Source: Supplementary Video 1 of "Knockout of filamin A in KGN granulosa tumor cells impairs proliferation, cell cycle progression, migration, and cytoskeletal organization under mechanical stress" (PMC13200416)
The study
The authors use CRISPR/Cas9 to delete filamin A (FLNA), an actin-crosslinking protein, in KGN cells, a human ovarian granulosa cell tumor line, and compare knockout clones with wild-type cells in growth, movement and response to mechanical stress.

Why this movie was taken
It is the wild-type recording of the wound-healing scratch assay; two knockout clones were filmed the same way. Cells were seeded in the two wells of a culture insert; removing the insert leaves a cell-free gap between two cell layers, one at the top and one at the bottom of the frame. Single-panel phase contrast, no fluorescent marker, in medium with 10% serum at 37 °C and 5% CO2. One frame every 20 min for about 72 h; the clock at top left reads hours:minutes. Scale bar 100 µm.

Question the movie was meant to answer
How do wild-type KGN cells behave at the edges of a cell-free gap over three days, and does the cover of the gap change, and when?

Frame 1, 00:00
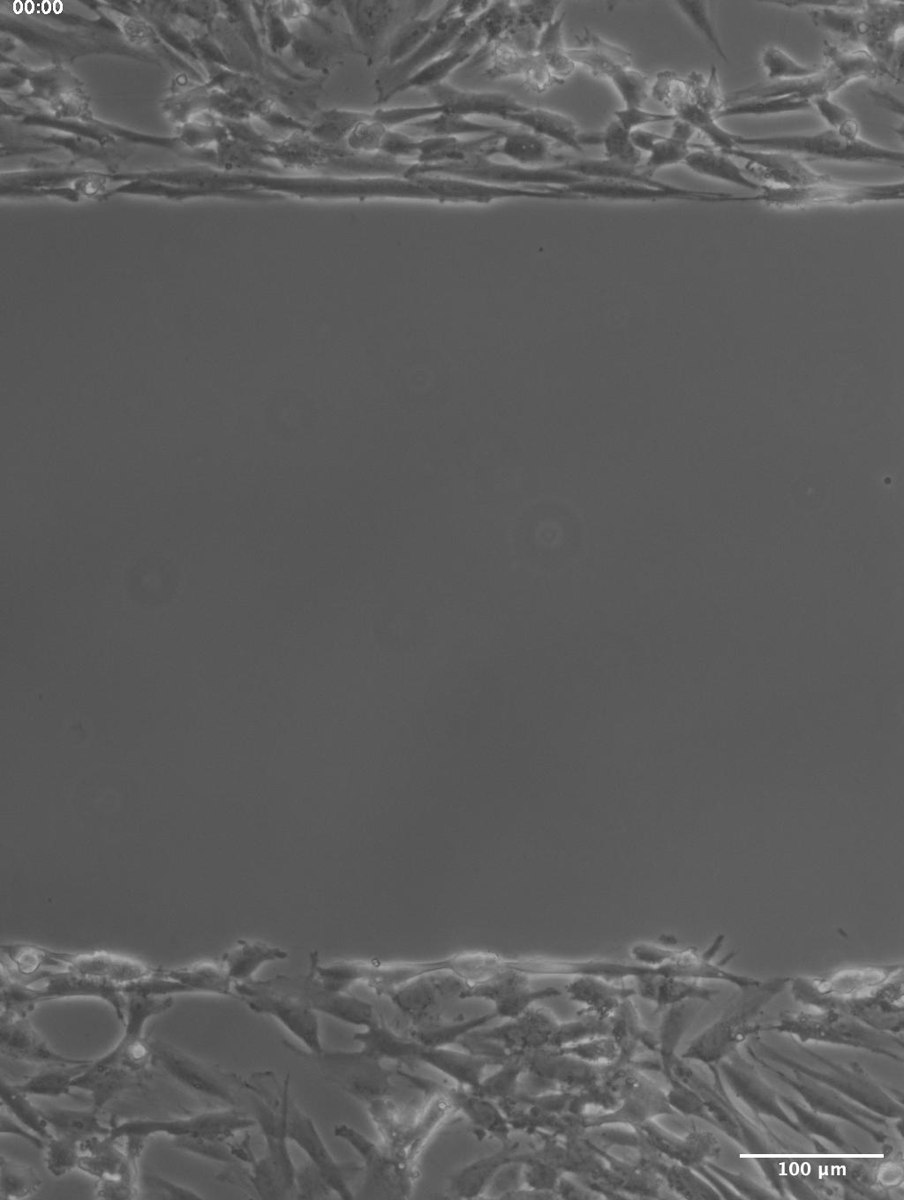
KGN cells are tumour-derived granulosa cells, and here they grow as two adherent sheets held to the dish by integrin adhesions and shaped by contractile actin. Filamin A, present in these wild-type cells, crosslinks actin filaments into networks and couples them to integrins and the membrane. In other cell types it helps stabilise protrusions and transmit force, though its loss can slow or speed migration depending on context. The assay asks what the cells do once a neighbour-free border opens: they could polarise, push out actin-driven lamellipodia and crawl in, while division in 10% serum could also add cells over three days. Cover of the gap alone will not separate these contributions.

At time zero the gap, roughly 530 µm across, holds no cells. The upper margin is lined by long, thin cells lying parallel to the border, probably because they aligned along the insert wall. The lower margin is similar but more ragged, and a few cells there already extend short processes beyond the line, so they may be starting to protrude or may simply have been disturbed by insert removal. Behind both margins, spindle-shaped and polygonal cells overlap in places and leave cell-free holes in others, so this is a loose, mesenchymal-like layer rather than a sealed epithelium.

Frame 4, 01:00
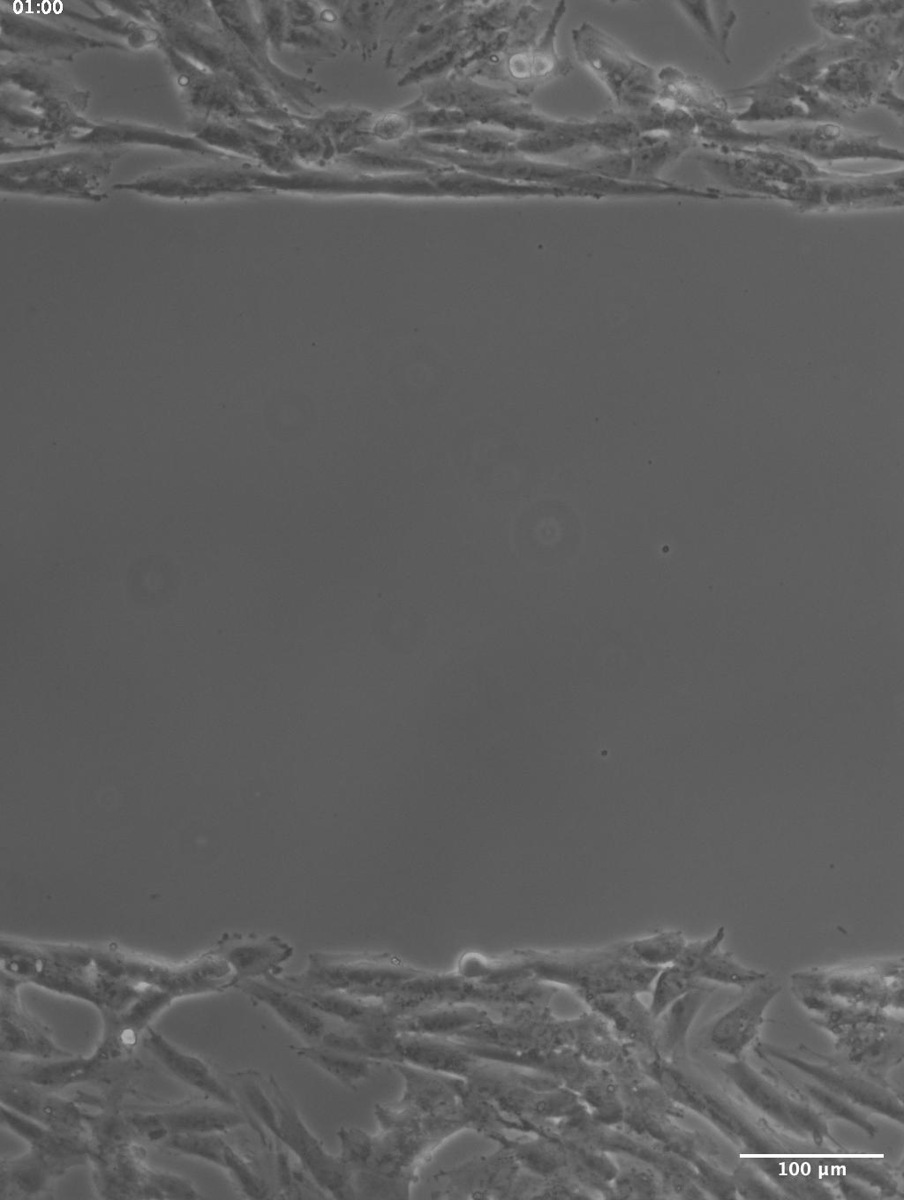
The border cells are mainly spreading and re-anchoring, and have not yet begun directed crawling. On the lower margin, several cells that were thick and phase-bright at removal flatten, mostly within 20 minutes, and push low, ruffled edges about 10 µm into the gap in places. This probably reflects actin polymerisation and new adhesions forming once the insert wall is gone, though recovery from handling could look the same. The short processes noted earlier do not grow steadily: one stays about the same length, which weakens the idea that they were early leading protrusions.

The upper border cells remain parallel to the gap and hardly advance, although the lining loosens as one cell broadens and separates from its neighbour. Behind both margins, cells rearrange and remodel the holes between them, so they are motile but not collectively aimed at the gap. A paired, rounded profile in the upper layer may be a cell finishing division, while a round, bright body on the lower margin could be a bleb or a rounding cell.

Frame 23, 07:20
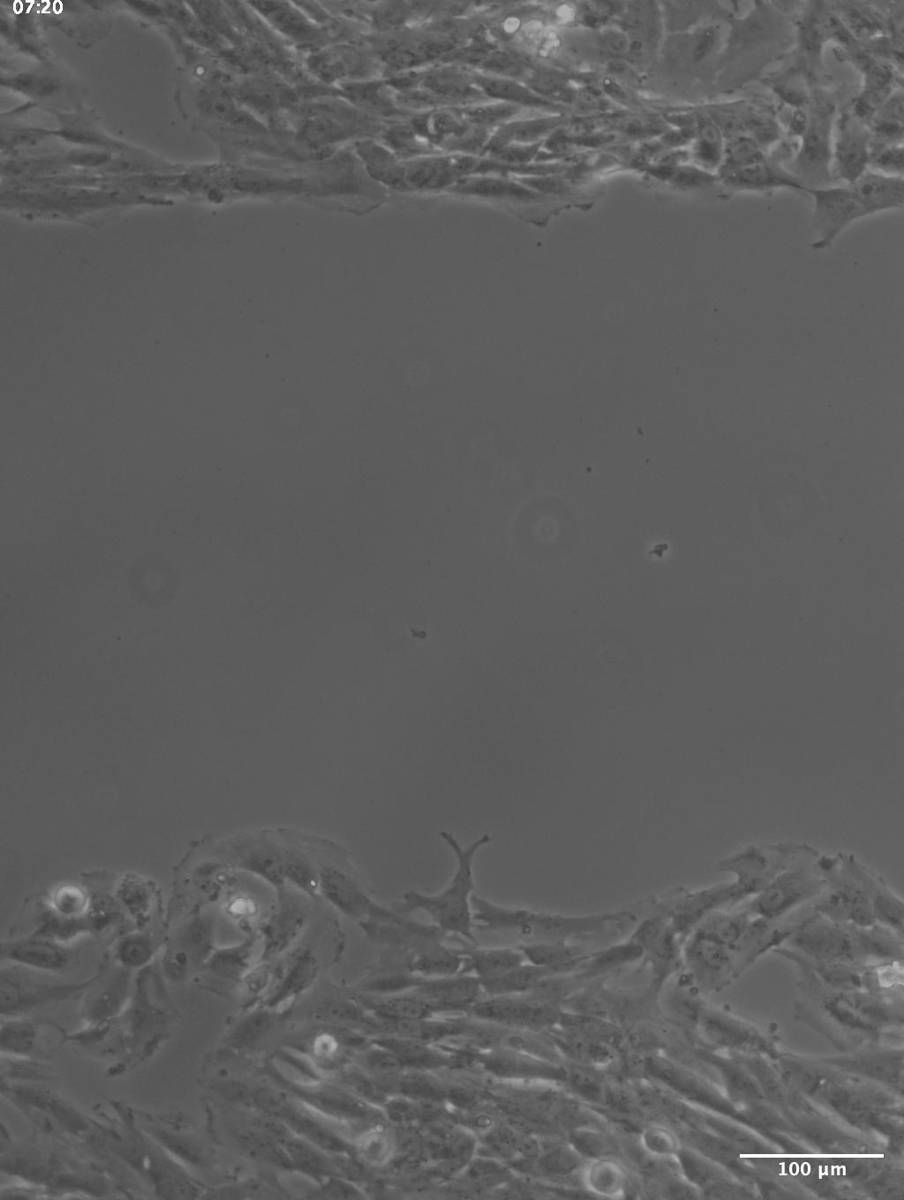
The lower-border cells have now switched from spreading to crawling. By 02:00 one has pulled away from the margin with a broad, ruffled lamella facing the gap. It stays isolated for a few hours until neighbours fan out and join it in an advancing lobe. A second lobe builds further along the same margin. Both lie about 70-80 µm beyond the starting line, roughly 12 µm per hour, while the stretch between them lags, its long cells drawn into a concave edge and one cell extending a forked process.

Probably, actin assembly pushes these lamellae forward while contractile cell bodies and weak cell-cell contacts let the front break and re-form. A hole widening behind the second lobe suggests that cells there move out faster than followers replace them. Scattered rounded, phase-bright cells may be dividing, but some could be dying.

The upper border stays mostly parallel to the gap. Small lamellae appear along it from about 04:00 and two short, pointed protrusions by 06:00, but none advances more than some 15-20 µm, so the two sheets respond unequally.

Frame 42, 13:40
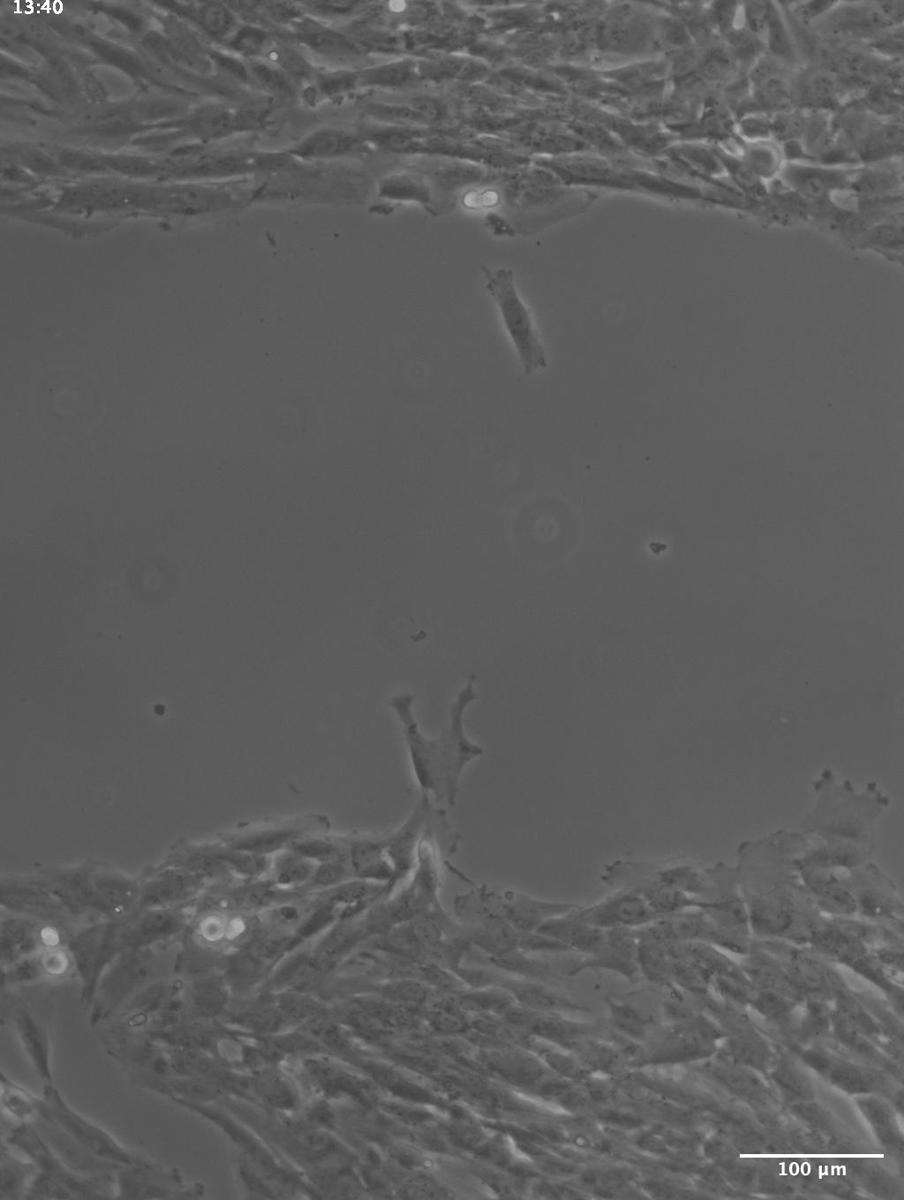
Invasion now depends on one leader cell, while most of the front advances slowly. In the lagging stretch of the lower border, the fork-shaped cell itself moves off the margin by about 09:40 and leads a stream: neighbours narrow and converge behind it by 11:40, and it branches into two or three slender arms. The tips are about 110 µm further on, roughly 17 µm per hour. Thin strands tie it to a tapered base, which suggests that the leader pulls on followers through adhesions that stretch and may break. The follower beneath it rounds up at 13:20 while still strung between leader and sheet, perhaps entering division or contracting under load.

The first lobe flattens into cells lying along the border and barely advances, so its early lead was not sustained; the second gains about 45 µm behind a broad, ruffled lamella. The hole behind the second lobe has filled, but one behind the first persists.

From the upper border, one cell protrudes, elongates on a trailing tail and detaches between 12:40 and 13:00, consistent with weak cell-cell adhesion. The rest stays nearly straight. A cell there is a sphere at 13:00-13:20 and a pair at 13:40, so it is probably dividing.

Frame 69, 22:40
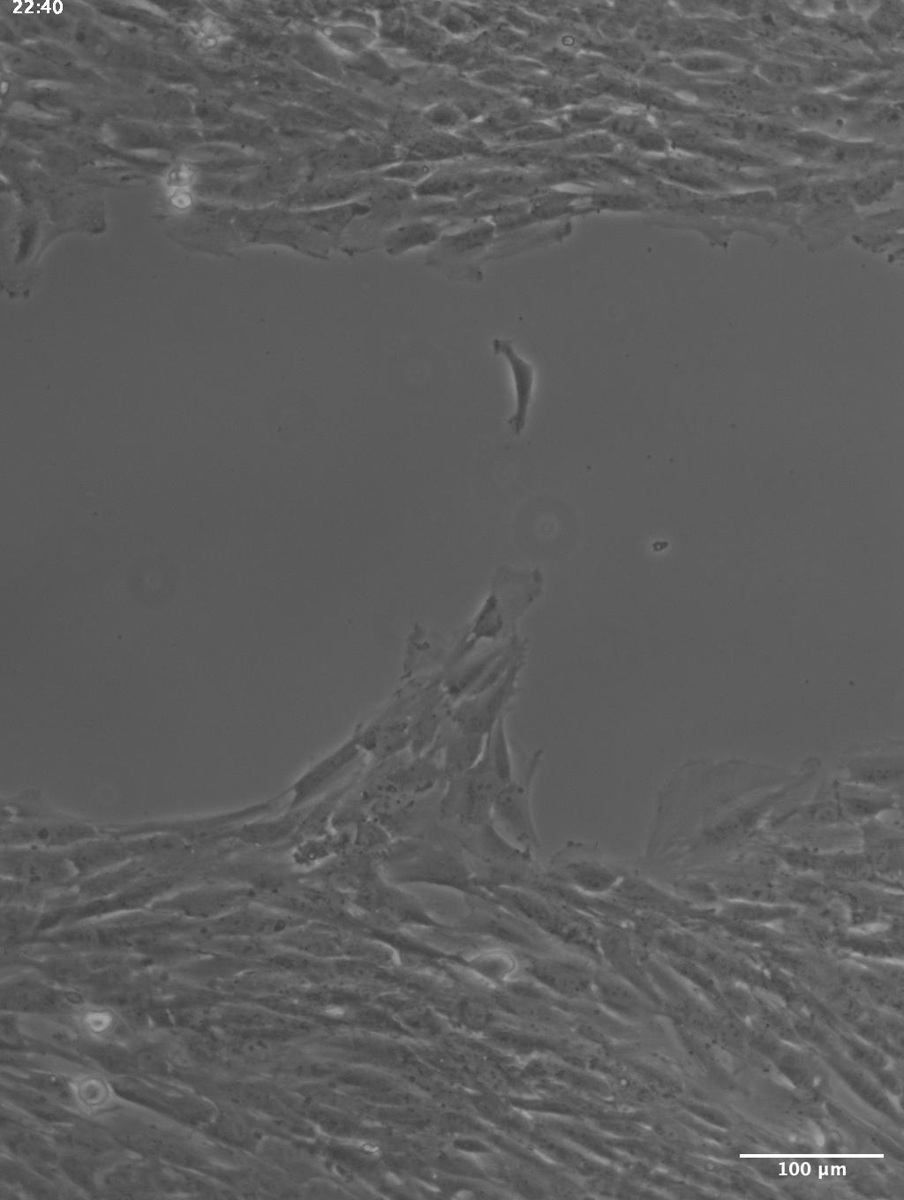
The lower stream has changed from a chain hanging on its leader into a broad, multicellular wedge. The strands to the leader thin and part between 14:20 and 15:00, leaving it isolated as a crescent with two arms. The base does not recoil: the next cell pushes a broad, ruffled lamella into the space and climbs about 40 µm by 17:00, so adhesion to the dish probably holds it. At 17:00 the leader rounds up just ahead of that lamella; it is lobed at 17:20 and spreads onto the stalk by 17:40, which fits division, though rounding and re-attachment without division is possible. The rejoined cells advance about 70 µm more by 22:40, roughly 15 µm per hour, while cells along the flank align towards the stream, suggesting mechanical or contact guidance.

The isolated upper cell is round at 19:20-19:40, respreads by 20:00-20:20, and two spindle cells lie end to end from 20:40. They part by 21:40, one joining the upper border and one staying in the gap. This is strong evidence of division, so proliferation adds cells within the gap.

The hole behind the first lobe has filled. The second lobe mainly spreads sideways, and the upper border gains little beyond scattered lamellae. About 70% of the original gap stays open.

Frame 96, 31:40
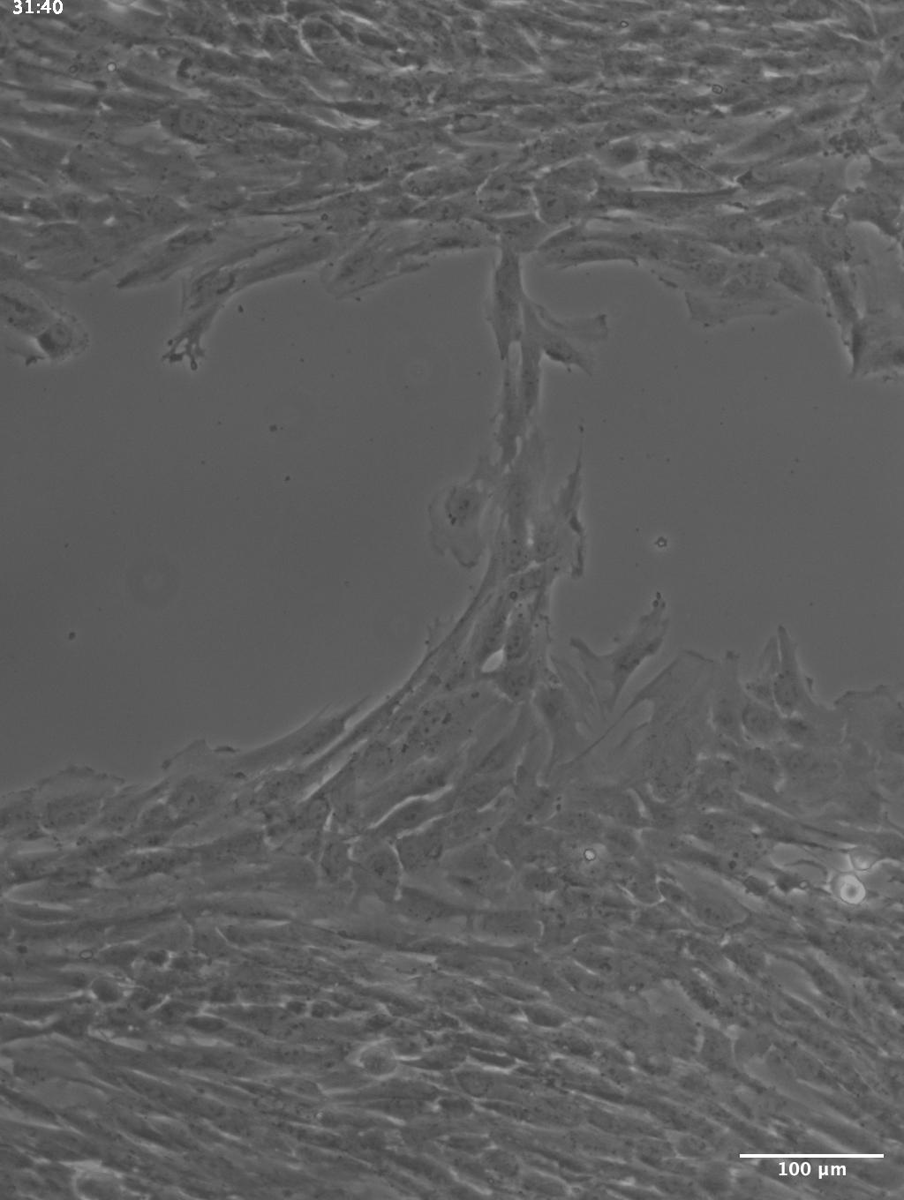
The two sheets have now joined through a multicellular bridge, so the gap is split into two open areas before it has closed. Both sides build the bridge. By 23:40 an upper-border cell reaches the isolated cell, which then crawls away, linked for a time by a thin thread and free by 26:20. Meanwhile the wedge's leader advances about 140 µm by 28:40, roughly 23 µm per hour. It meets the upper strand at 29:20, and between 29:40 and 30:00 its long rear tether snaps, leaving it attached to the upper cells while the stub draws back on the wedge. Its cell-cell link to the followers was therefore the weaker one. The elongated, once isolated cell touches both the upper strand and the wedge from 29:20, making the first continuous link, and by 31:40 cells line up end to end across the gap. The bridge straightens as it forms, suggesting actomyosin tension across new contacts.

Elsewhere, the second lobe has gained about 80 µm with broad lamellae, and the upper border now sends out several pointed groups, so its delay is ending. A cell that rounded within the wedge at 25:40 was probably dividing.

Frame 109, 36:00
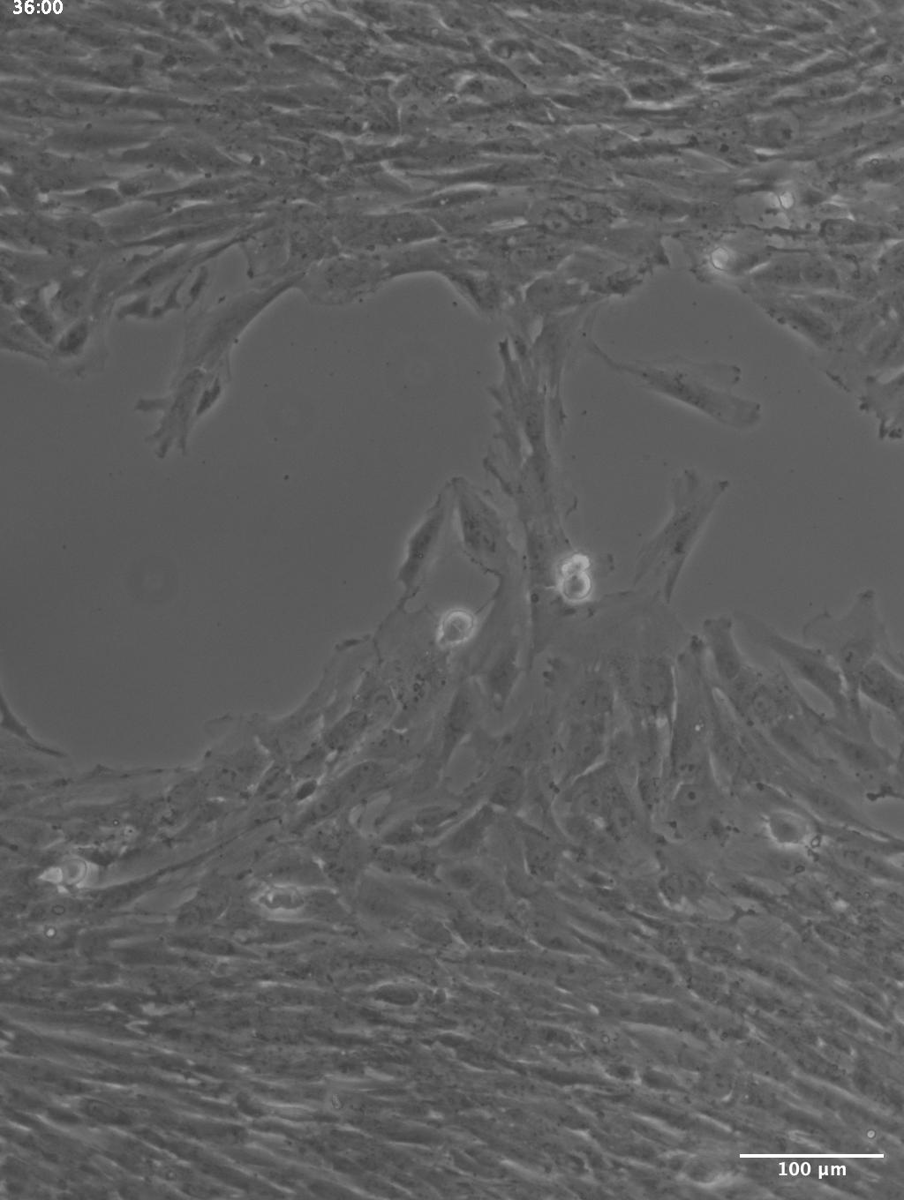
The bridge has become a scaffold that cells both reinforce and leave, so the gap is now also filling sideways from it. At its base, the taut, concave flank facing the first lobe gives way to ragged lamellae and advances about 50 µm, while a broad lamella fills the notch toward the second lobe. This suggests that cells relax the stretched edge as they spread and add adhesions. At the top, upper-border cells crowd onto the anchor and widen it.

The former wedge leader, which had attached beside the upper strand, peels off the bridge near the upper sheet, keeping a thin tail; another cell extends from the notch, its tip gaining about 85-90 µm (roughly 20 µm per hour). Cell-cell adhesion therefore stays loose despite the bridge. In the second lobe, cells turn to fan toward the gap, and an upper pointed group advances about 65 µm.

Rounded cells appear repeatedly, including one at the second lobe's front that is a sphere at 34:40, lobed at 35:00 and flat by 35:20. Division is likely, although the blebby pair on the bridge could be dying. Both open areas remain.

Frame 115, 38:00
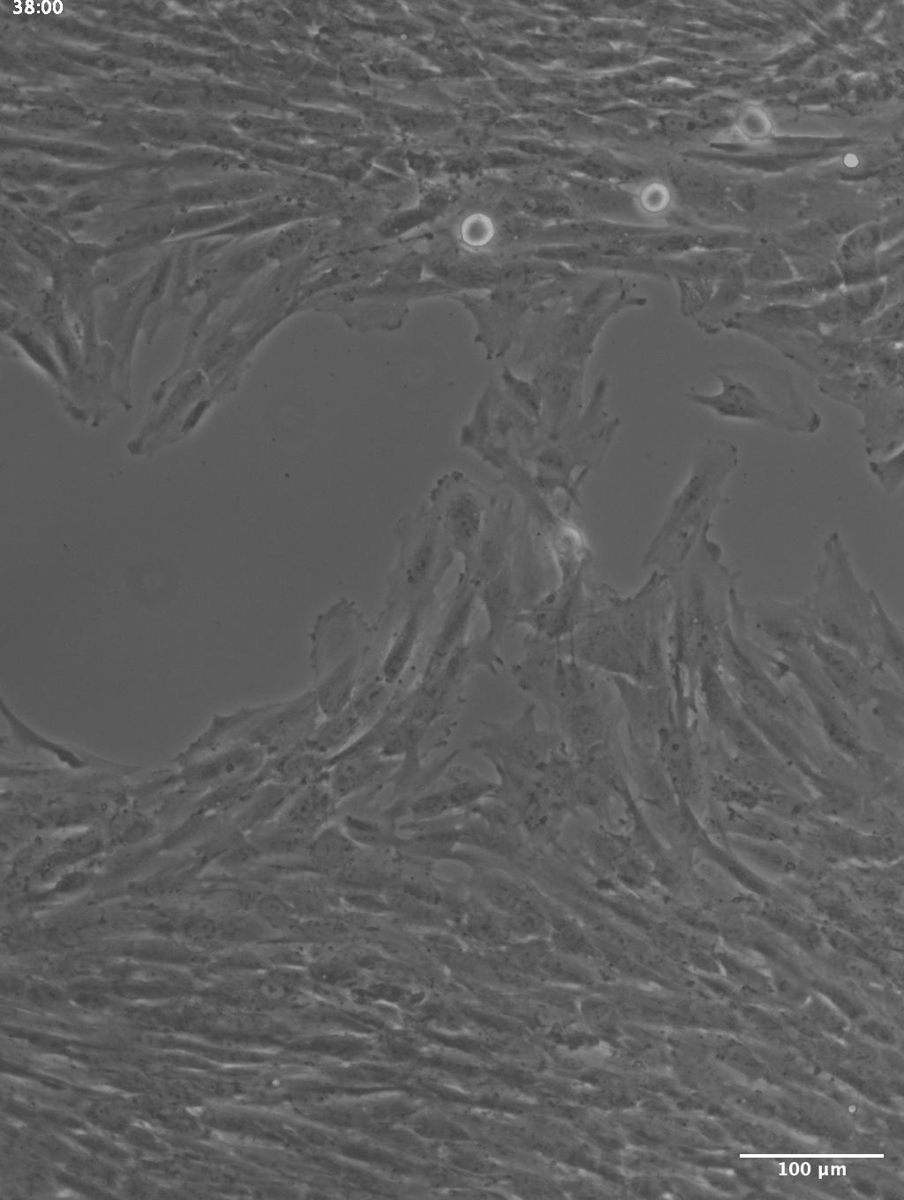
The bridge cells are relaxing from a taut strand into a broader, branching network. From 36:40 they spread sideways with ragged lamellae, probably anchoring to the dish instead of mainly pulling on one another, while a second pointed lamella grows down from the upper border beside the anchor. The cell that had peeled off loses its tail by about 37:00, then fans out and crawls away, again showing how loose these junctions are.

On the wedge, the rounded cell flattens by 36:20 and the cells beside it close the slit next to the bridge. Lower on the flank, a broad ruffled lamella advances about 40-50 µm. A smooth area in the wedge behind may be a new hole or a very thin lamella.

The second lobe's pointed front gains about 40 µm and a neighbouring upper group advances similarly, but the earlier upper leader stalls. Three cells in the upper sheet are rounded at 38:00, probably for division. The bright pair on the bridge shrinks and partly flattens, which leaves respreading daughters or death possible.

